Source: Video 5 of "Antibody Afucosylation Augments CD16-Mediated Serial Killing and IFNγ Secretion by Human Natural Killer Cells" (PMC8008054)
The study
The authors coat CD20-expressing human B cell lines with an anti-CD20 IgG1 antibody or with its version lacking fucose (anti-CD20-AF), which binds the NK cell receptor CD16 more strongly. They mix these targets with primary NK cells from healthy donors and follow contacts between individual cells.

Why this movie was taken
It is an example from the live imaging of NK cells with 721.221 B cells coated with anti-CD20-AF, in fibronectin-coated microwells (450 × 450 µm), with one NK cell for every three targets. Single panel, an enlarged region: fluorescence over brightfield. NK cells (calcein dye) are blue, target cells (another calcein dye) are green, and the dead-cell dye To-Pro-3 is red. Confocal microscope, 20x objective, one image every 3 min; the printed clock (h:min) runs from 00:00 to 05:09. No scale bar is visible in the frames supplied.

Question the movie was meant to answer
How do NK cells move among and contact the coated target cells, and which cells, if any, take up the dead-cell dye, and when?

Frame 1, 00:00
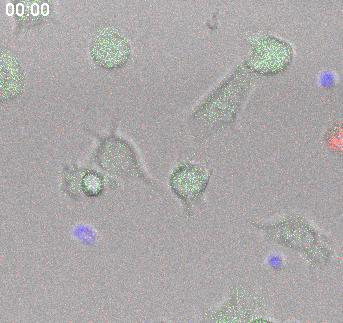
The system is antibody-dependent killing by NK cells. Anti-CD20-AF coats the 721.221 B cells, leaving its Fc ends for CD16 on any NK cell that touches them. In other work, CD16 clustering signals through ITAM-bearing adaptor chains, arrests the NK cell, and drives perforin and granzyme release into the synapse. Without fucose, the Fc binds CD16 more tightly, so a brief touch should trigger more readily. 721.221 cells also lack most classical HLA class I, so weak inhibition through KIRs probably favours attack too. To-Pro-3 enters only once a membrane fails, so it marks late death, not the moment of the hit.

At the start, three small calcein-labelled NK cells lie among larger targets, and none is clearly bound to one. The NK cell near the elongated target comes closest, but a gap seems to remain. Another NK cell is elongated, suggesting it is already crawling, while the other two are compact. Most targets retain calcein and exclude To-Pro-3, so their membranes are intact; several have spread or extended processes, probably by adhering to the fibronectin. One cell at the field's edge is already To-Pro-3-positive, so its death predates the filmed contacts and cannot be credited to them.

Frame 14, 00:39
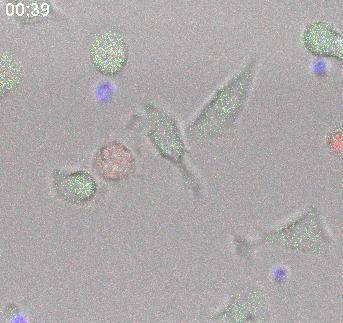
One NK cell has completed what looks like a kill and moved on. The elongated crawler reached the spread target between 00:06 and 00:12, and by 00:12 that target had already rounded and was retracting its processes, probably as its cytoskeleton and adhesions failed. The NK cell flattened over it at 00:18, a broad contact consistent with a lytic synapse fed by CD16. At 00:27, with the NK cell still touching, faint To-Pro-3 appears in the target; it strengthens through 00:39 as calcein fades, so the membrane failed at least 15 min after rounding. Perforin and granzyme probably caused this, though neither is labelled and spontaneous death cannot be strictly excluded. A neighbouring target beside the dead cell keeps its calcein, so the damage is confined to the contacted cell.

By 00:33 the NK cell had detached, elongated and resumed crawling; at 00:39 it is compact beside a round, intact target. The other two original NK cells moved by about one NK-cell diameter at most, though a target has come up against one of them. A fourth NK cell appears briefly at a corner of the field at 00:36 to 00:39, touching a calcein-positive target that is only partly in view, so the killer seen here is not the only effector making contacts.

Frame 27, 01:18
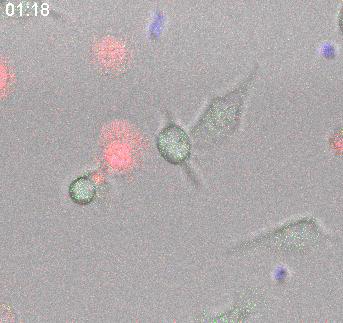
The same NK cell appears to have killed a second target, which makes it a serial killer. It was touching the round target by 00:45 and lay along its side at 00:51, but by 00:54 it had separated, so the contact lasted only about 6 to 9 min. From 00:57 the target looked larger and more diffuse, consistent with swelling through a damaged membrane. Weak To-Pro-3 entered at about 01:03 to 01:06, became clear at 01:12 and was strong by 01:18 as calcein faded. This time the NK cell left before the membrane failed, so the lethal hit was probably delivered during that short contact and death then ran without it.

The first victim ballooned into lobes and stained more brightly, probably as To-Pro-3 reached more nucleic acid. Another target, at the field's edge, also turned positive from about 01:00, with no NK contact visible there. By 01:15 a faintly positive cell lies at the corner where the fourth NK cell was seen; it may be the target that NK cell touched, but the cell left view in between.

The uncontacted mid-field target near the first victim rounded, re-spread and rounded again while keeping calcein, so rounding alone, which I earlier read as damage, is weak evidence of a hit. The other two NK cells stayed compact, and one lost its target contact without visible killing.

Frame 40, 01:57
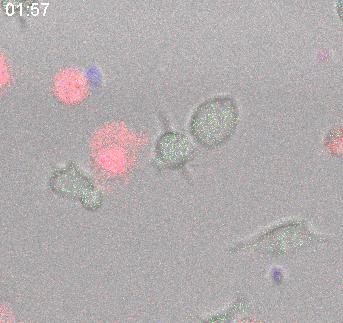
The serial killer makes no new visible kill; it turns back and re-engages its second victim, already dead. It reversed by 01:30, touched the corpse by 01:36 and was still against it at 01:57, while its position around the rim changed. From 01:45 the corpse shifted markedly, by nearly its own diameter, and the pair stayed together, so the NK cell is probably towing or pushing a poorly anchored body. Anti-CD20-AF left on the corpse could still hold CD16, though ordinary adhesion would look similar; either way, time spent here delays its search for live targets.

One of the compact NK cells has itself died: between 01:36 and 01:45 it lost calcein and became To-Pro-3-positive, with no target touching it. Spontaneous death seems likeliest, but the cause is not visible.

The long, spread target beside the rounded mid-field target retracted from about 01:45 and was round by 01:57, untouched by any NK cell and calcein-positive, again showing that rounding alone does not mean a hit. The smaller mid-field target stays round with thin processes. The target on the other side of the first victim keeps remodelling and retains calcein.

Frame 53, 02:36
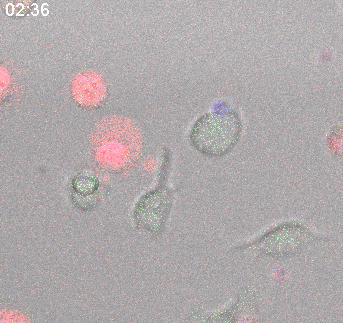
The serial killer has left its dead victim and found a live third target. It had separated from the corpse by about 02:03, crawled through open space, elongating by 02:24, and reached the large round target by 02:30. The corpse followed it a little as it pulled away, then stayed put, which supports towing. At 02:36 the NK cell is compact on the target's rim, consistent with a CD16-driven stop. This target is the long cell that rounded by 01:57, so it was already round half an hour before any NK contact and its shape cannot be read as a hit. It still holds calcein and excludes To-Pro-3, but the earlier kills showed dye only well after contact, so a hit cannot be judged yet.

The remaining compact NK cell dimmed by 02:24 and took up To-Pro-3 by 02:30, without a visible target contact, so only the serial killer is left of the original three effectors. Its death is unexplained too.

The smaller mid-field target, round with thin processes since about 01:09, re-polarised from 02:12 and crawled off trailing a long tail, so in that cell rounding was reversible. The first victim's lobe became a detached, To-Pro-3-positive fragment by 02:36, probably membrane-bound debris.

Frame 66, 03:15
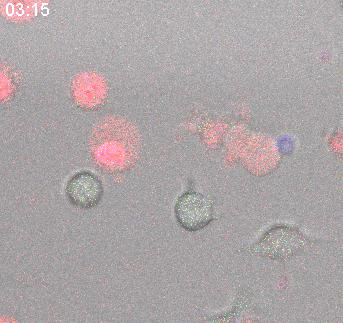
The serial killer has apparently made its third kill, this time with an apoptosis-like course. Within about 12 min of contact, by 02:42, the smooth round target had broken into large lobes around the NK cell. These lobes held calcein and showed no clear To-Pro-3 through 02:54, so the cell was dismantling itself behind a largely intact membrane. Granzyme B entering through perforin pores probably activated caspases; in other work caspase-cleaved ROCK1 drives forceful contraction and blebbing (PMC8087448). Weak To-Pro-3 appeared in one lobe, probably the nuclear one, at 02:57 to 03:00, nearly half an hour after contact. It reached the paler lobes by 03:06 and filled the swollen remains by 03:15, consistent with secondary necrosis. The first two victims showed less fragmentation before dye entry, so the balance of perforin damage and apoptosis may vary between hits.

The NK cell keeps its calcein and still touches the corpse's far rim, so it has not yet disengaged.

The mid-field target briefly met the remodelling target around 02:42, then migrated away and rounded. The remodelling target broke into shifting round lobes between 02:48 and 03:03 and became one smooth sphere by 03:06, with no NK cell near it and no To-Pro-3. Blebbing is therefore not specific to NK attack either. Another target at the field's edge turned positive by about 02:42 without an NK contact in view.

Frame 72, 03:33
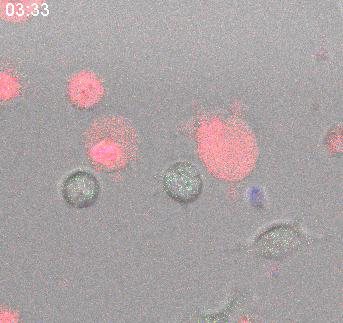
The serial killer has finally released its third victim, about an hour after touching it and roughly 35 min after To-Pro-3 first entered. From 03:21 to 03:27 it moved across or over the swollen corpse to the opposite rim, and by 03:33 it was free, slightly elongated and near a live, spread target, with a gap remaining. It kept its calcein, so killing has not visibly cost it membrane integrity. Tight CD16 binding to the afucosylated Fc may have slowed release. In other work, CD16 shedding by ADAM17 helps NK cells detach from antibody-coated targets (PMC6122987), but that cannot be seen here.

The corpse brightened steadily as dye reached more nucleic acid. Its two main lobes merged or overlapped into one ovoid between 03:30 and 03:33, just as the NK cell let go, so lost tension may have contributed.

The neighbouring round target put out short, changing protrusions and moved toward the corpse. It retains calcein and excludes To-Pro-3, so proximity to the dying cell has not visibly harmed it.

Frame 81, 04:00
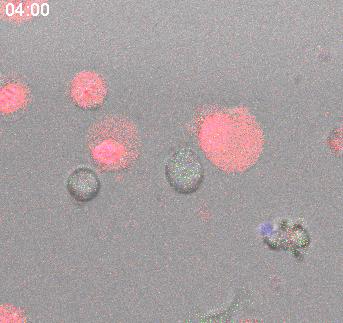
The serial killer has attacked a fourth target almost as soon as it was free, and that cell is now blebbing. The NK cell reached the spread target by 03:36 and flattened along its edge at 03:42, as expected of a CD16-fed synapse. The target had drawn in and rounded by 03:48, then broke into blebs between 03:48 and 03:51, at most 15 min after contact. This repeats the third victim's course, so granzyme-driven apoptosis again seems likely. Unlike the mid-field target's reversible rounding, this rounding ended in blebbing under an attached NK cell. Weak To-Pro-3 appears inside the body at 03:54 to 03:57, about 18 to 21 min after contact, and persists at 04:00 while calcein is retained. Full membrane rupture need not be involved: in other apoptotic cells, caspase-cleaved pannexin 1 channels admit To-Pro-3 (PMC7806264), and perforin pores could also leak.

Three previous kills have evidently not exhausted this NK cell; in other work, each hit spends only part of the lytic granule store. It shifted across the target by 03:54 and remains at its rim, calcein-positive.

The third victim has become a swollen ovoid, nearly a sphere, while the live target close beside it keeps its calcein. The uncontacted target beside the first victim, a smooth sphere since 03:06, has begun to shrink.

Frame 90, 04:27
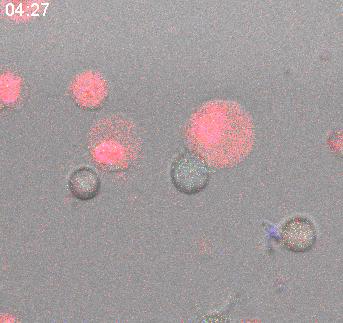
The fourth target has stopped blebbing and drawn itself back into one smooth, rounder body, so most of its lobes were blebs still joined to it. By 04:09 a round main body and one small lobe remained beside the NK cell, and by 04:18 that lobe could no longer be told apart. The target may have absorbed it, or the NK cell, which had by then moved onto the spot, may have covered or kept it. Actomyosin contraction has probably collapsed and water is starting to enter, as when apoptosis passes into secondary necrosis, though swelling is still slight. To-Pro-3 stays weak but persistent at 04:27, some 50 min after contact, and calcein remains. The membrane is therefore leaky to the dye but has not failed outright, and recovery cannot be excluded.

The NK cell stretched away from 04:03 to 04:12, linked to the target through the small lobe, then lay close against the sphere again by 04:18, probably through persistent adhesion. It is now irregular with thin processes but keeps calcein.

The live neighbour came into contact with the third victim by about 04:09 and still holds calcein, so touching a corpse has not visibly harmed it. The uncontacted sphere beside the first victim shrank by about an eighth in radius between 03:51 and 04:03 and stayed small. This resembles apoptotic volume loss, and from about 04:20 it shows a hint of To-Pro-3.

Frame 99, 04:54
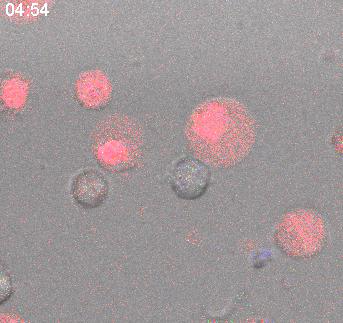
The fourth target's membrane has now failed, so the serial killer's fourth apparent kill is established. The target swelled from 04:30 and lost its sharp rim by 04:36, and its weak To-Pro-3 signal rose steeply from 04:36 to 04:39, about an hour after contact, then kept brightening through 04:54 as calcein faded. Swelling just before the steep dye entry fits secondary necrosis: ion control probably failed, water entered, and the stretched membrane then gave way. The weak signal began only about 20 min after contact, much as in the other victims. The slow step here was therefore the passage from a leaky to a ruptured membrane. A weaker perforin hit could explain this, as could stronger membrane repair, though neither is visible.

The NK cell let go between about 04:30 and 04:36, as swelling began and before the steep dye rise. It elongated at 04:42 but stayed nearby, irregular and calcein-positive, though dim.

The live neighbour still touches the third victim and excludes To-Pro-3. The shrunken, uncontacted target beside the first victim has turned weakly To-Pro-3-positive, clearly so from 04:45, and swelled back to its earlier size by 04:54, so it too seems to be dying.

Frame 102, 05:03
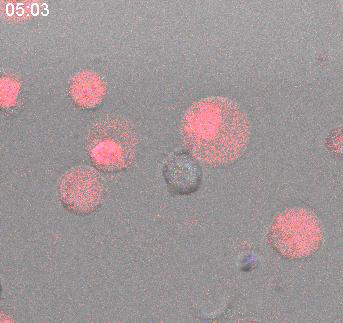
A target with no visible NK contact has now reached full membrane failure. This cell, beside the first victim, swelled further by 04:57, lost its dark rim by 05:00 as To-Pro-3 rose steeply, and was strongly positive by 05:03. The final swelling took about 9 min, but the death was much longer: the cell lobed at 02:48 to 03:03, became a smooth sphere, shrank from 03:54 and leaked dye weakly for at least a quarter of an hour before bursting. That order, shrinkage, weak dye entry, then swelling and rupture, fits apoptosis passing into secondary necrosis, as in the fourth victim, rather than sudden lysis. Spontaneous death, antibody or imaging stress, or a delayed effect of an unseen contact could each explain it. Some background death must therefore be allowed for when judging the NK-contacted targets.

The serial killer has drawn a little farther from its fourth victim and become compact, still calcein-positive and without a new target. The live neighbour keeps touching the third victim, extends small protrusions around 05:00 and still excludes To-Pro-3, so contact with a corpse alone is not sufficient to kill.

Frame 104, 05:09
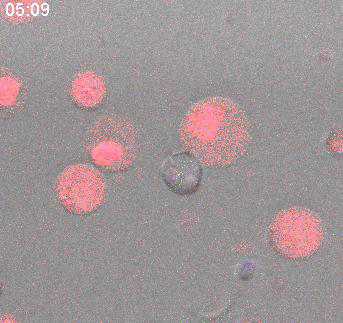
The latest target to die is completing its membrane failure: To-Pro-3 strengthens throughout the cell from 05:03 to 05:09 as the cell swells slightly, so dye is probably still reaching nucleic acid. Still no NK cell touches it, so its death remains unexplained.

The serial killer stays compact near its fourth victim, calcein-positive though much dimmer than at the start, and without a new target. The live neighbour puts out a small protrusion away from the third victim. Its calcein is now barely above background, so its sharp rim and To-Pro-3 exclusion are the better evidence of an intact membrane.

Overall, one of the three original NK cells made four apparent kills, while two died without a visible kill and a fourth crossed only the corner of the field. Weak dye entry came about 15 to 18, 18 to 21, 27 to 30 and 18 to 21 min after contact, with no steady trend. Bright staining took longer in the last two, at about 30, 30, 36 to 39 and 63 min. In other work, repeated CD16 stimulation lowers perforin secretion, largely through CD16 shedding, and later kills tend to be slower (PMC6122987). Slower death-receptor killing (PMC5216932) or target differences could also explain this, and four events cannot decide. Without a fucosylated comparison here, the movie cannot show how much afucosylation contributed.

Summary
Anti-CD20-AF marks 721.221 targets for NK cells. In other work, CD16 binding to the Fc triggers granule release, and perforin and granzymes kill the target. One NK cell was linked to all four clear contact-then-death sequences here. It reached targets in turn by 00:12, 00:45, 02:30 and 03:36. Weak To-Pro-3 entered them at about 00:27–00:30, 01:03–01:06, 02:57–03:00 and 03:54, and they stained brightly by 00:42, 01:15, 03:09 and 04:39. Between attacks it crawled in an elongated form, then became compact or flattened on the next target.

The first two victims fragmented little before dye entry. The third and fourth blebbed within about 15 min of contact, leaked dye weakly, then swelled and ruptured, consistent with apoptosis passing into secondary necrosis. The NK cell lingered on some corpses but kept some calcein to 05:09. Two other NK cells stayed compact and took up To-Pro-3 by 01:45 and 02:30. A fourth touched a target at the corner of the field at 00:36–00:39. Several targets died without a visible NK contact: some at the field's edges, and one in full view that lobed at 02:48–03:03, shrank from 03:54 and ruptured at 05:00–05:09.

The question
The movie answers this partly. Movement, contact and dye timing are clear for one NK cell: it crawls, stops on single targets and leaves, and all four become To-Pro-3-positive. Weak entry comes roughly 15–18, 18–21, 27–30 and 18–21 min after contact, and bright staining about 30, 30, 36–39 and 63 min after. The key intervals are 00:06–00:42, 00:45–01:15, 02:30–03:09 and 03:36–04:42; 03:33 and 05:09 show the third and fourth outcomes.

Causation is only inferred. Neither granules nor perforin are labelled, and an uncontacted cell died by a similar route (02:48–05:09), so some background death exists. With one active killer and no fucosylated control in the movie, it cannot show what afucosylation contributes. In the study's single fucosylated example (Supplementary Video 2), two contacted targets stained only roughly two hours or more after contact, but it was chosen to show slow lysis.

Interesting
1. Weak dye entry came at similar times in most kills, but full rupture took about an hour in the fourth, and the last two victims blebbed first. Less perforin per hit after repeated CD16 use (PMC6122987) could shift death from lysis toward apoptosis. The sequence is clear, but the cause is a guess from four events. It is not a rule: in Supplementary Video 1 the second target stained at least as fast after contact as the first. Label granules and add caspase and granzyme B reporters to targets across serial kills.

2. The NK cell stayed with dead targets: it re-engaged the second (01:36–01:57), apparently towing it, and held the third about 35 min after dye entry. Antibody left on corpses may trap CD16 and slow serial killing; in other work, blocking CD16 shedding prolongs contacts (PMC6122987). Contact is certain, the mechanism unknown. Compare fucosylated antibody, CD16 blockade and ADAM17 inhibition, measuring dwell time.

3. Two of the three original NK cells died without killing or touching a target at death. They may have been unfit from the start, or harmed by dye, light or earlier activation. The deaths are fairly certain, the cause unknown. Image NK cells alone, with uncoated targets and at lower light dose.

